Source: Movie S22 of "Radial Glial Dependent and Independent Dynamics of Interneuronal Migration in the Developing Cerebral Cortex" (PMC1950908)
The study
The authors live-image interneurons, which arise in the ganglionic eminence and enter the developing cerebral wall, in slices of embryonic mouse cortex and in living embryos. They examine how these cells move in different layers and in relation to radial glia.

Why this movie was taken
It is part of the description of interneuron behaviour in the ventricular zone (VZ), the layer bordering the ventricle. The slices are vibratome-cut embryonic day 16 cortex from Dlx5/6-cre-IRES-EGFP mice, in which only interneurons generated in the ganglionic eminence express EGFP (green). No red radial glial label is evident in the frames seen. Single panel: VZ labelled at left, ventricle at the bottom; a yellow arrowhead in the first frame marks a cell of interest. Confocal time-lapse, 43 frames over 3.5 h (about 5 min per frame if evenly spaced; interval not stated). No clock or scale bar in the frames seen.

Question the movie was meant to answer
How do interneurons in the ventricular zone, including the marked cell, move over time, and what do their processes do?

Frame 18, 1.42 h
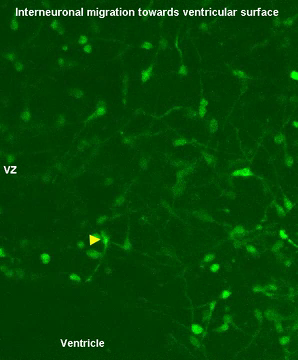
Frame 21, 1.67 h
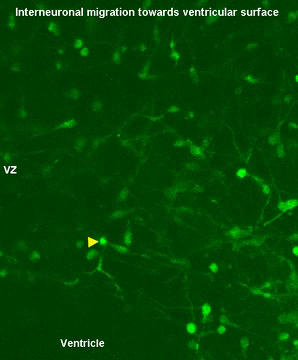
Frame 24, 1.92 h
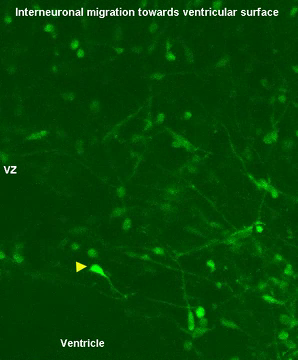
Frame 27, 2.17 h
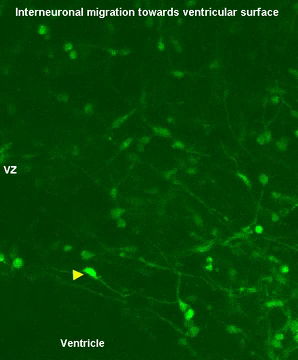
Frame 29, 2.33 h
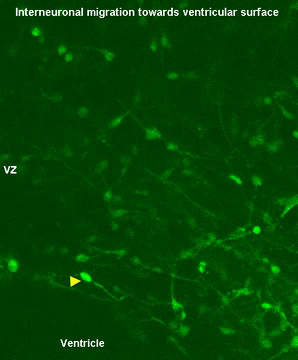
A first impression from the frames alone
A migrating interneuron abruptly becomes a process-poor ball, stays put for about half an hour, and is replaced by two small bodies. Seen: a bright elongated cell slides along its process (to 1.75 h), then within one interval becomes a compact ball with a bright arc beside it (1.83-1.92 h). The ball barely moves through 2.33 h, and at 2.50-2.58 h two small, similar bodies occupy its place. The notes do not describe this. Known: migrating interneurons are normally regarded as postmitotic, although dividing GABAergic progenitors outside the ganglionic eminence have been reported. Inference: sudden rounding, a pause of roughly mitotic length and a doublet would suit a division. The marked shrinkage on rounding and the detached-looking arc suit death and fragmentation at least as well. Overlap of two cells and loss of part of the cell from the optical section also remain possible.

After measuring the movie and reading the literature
A paused migrating interneuron briefly looks like a ball
A bright young interneuron shows as a small ball for about half an hour and then as two small bodies, but one larger body replaces them and moves on, and the authors' own marked cell goes through a similar shrink, two-body and recovery cycle, so a normal stop-and-go migration step is more likely than division or death.

Identity across frames 31-34 cannot be proved: there is no z-stack, nuclear or death marker. The conclusion concerns one cell, read against three others in the same movie.

Interneurons migrate by stop-and-go: a swelling forms ahead of the soma, the soma waits, then moves into it. The question was whether one bright cell near the ventricle instead divided or died.

The appearance is real. Between frames 22 and 23 a bright elongated cell gives way to a small round body with an arc beside it. It is nearly still on screen for about 30 minutes, dims at frame 30 and is a doublet in frames 31-32. Two details need mending: the cell seen at 1.42-1.67 h is a neighbour, the source entering from the right edge; and the tissue drifts beneath the ball.

What follows favours movement. As the right body fades the left one grows, frame 33 holds one body, and in frame 34 a body lies 16.6 px further along the original direction. Two daughters do not persist and no debris is seen.

The best test is the authors' own marked cell. It shrinks from 139 to 47 px, shows a rear ball of 33 px and a separate front body at frame 22, and becomes one 115 px body at frame 23; its total signal dips and returns. A second bright cell on the event's own route also goes doublet, ball, elongated body, and the neighbour rounds and elongates. So all 3 comparison cells became compact and resumed. In S19-S21, 0 of 3 movies and 0 of 6 detector candidates clearly showed the whole sequence, one being ambiguous.

Evidence against my reading: the new body carries about half the arriving cell's signal; another process or cell occupied the left position in frames 24-29 and a spot there is unassigned; the cell is lost after frame 35. The ball's small size counts only weakly against mitosis, because control cells also look too small when round. End-on orientation is inferred.

The source paper does not mention the cell, but describes and shows swelling and translocation; Figures 1-4 and 8 add nothing on it. The nearest study gives control pauses averaging 31 minutes. Cortical GABAergic progenitors can divide, so division remains possible in principle.

My estimate: translocation partly out of section 72%, overlap 20%, death 5%, division 3%. Either leading reading is ordinary.

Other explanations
OVERLAP OF TWO CELLS (about 20%): the bright cell sinks out of the section and a dimmer one passes. For: crowded field, left position already occupied in f24-29, spot at (242,230), incomplete recovery of signal. Against: left rises as right falls, and movement continues in the original direction. Equally ordinary.
DEATH (about 5%): For: abrupt small round form, arc, dimming from f30. Against: the ball grows over f23-28, no debris is visible in f33, and the marked cell shrinks similarly and recovers. Stands only if the f33 body is unrelated.
DIVISION (about 3%): For: pause of about 30 min, doublet. Against: 0 of 2 expected daughters persist as a pair in f33; ball smaller than a rounded whole cell. The size argument is weak: rounding controls also fall short of the constant-volume prediction (about 9.1 px seen against 10.3, and 8-9 px against 10.2), and the marked cell loses 84% of its signal. No chromatin marker, so not formally excluded.
FILE ARTEFACT: repeated frames and strong bleaching excluded. Section loss is part of the favoured reading.

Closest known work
NEAREST: PMC7642122 (opened, passages): cortical interneurons in co-culture; swelling extends, soma translocates; control pauses 31.21 +/- 1.05 min, 2.50 events/h. Same: pause of about 30 min then a jump. Differs: culture, finer imaging, no small ball described in the passages read. What is left as new: nothing beyond one low-resolution example.
PMC1950908 (opened): source; swelling then translocation; not this cell.
PMC5847171 (opened, passages): two-stroke movement with pauses, including E13.5 slices; different age and question.
PMC8297055 (opened, passages): GABAergic intermediate progenitors incorporate EdU in cortex, so division is possible in principle; fixed tissue.
PMC7373431 (not opened; search result only): programmed death of cortical interneurons.

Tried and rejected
First bright cell as source (rejected). Repeated frames and bleaching (none). Drift (present). Constant-volume rounding: predicted about 9.9 px, seen at most 7.4 px, but controls fall short too, so demoted to weak evidence. Dip in combined signal as evidence against one cell: rejected, as the marked cell dips to about 7,300 in f21-22 from 16,206. Two persistent daughters: absent in f33. Automatic search in S19-S21: 6 candidates, none clear. One tracking of reference cells returned nothing. The automatic marked-cell measurement in a check sometimes merged neighbours and was replaced by the listed components in a check. No micrometre scale was attempted.

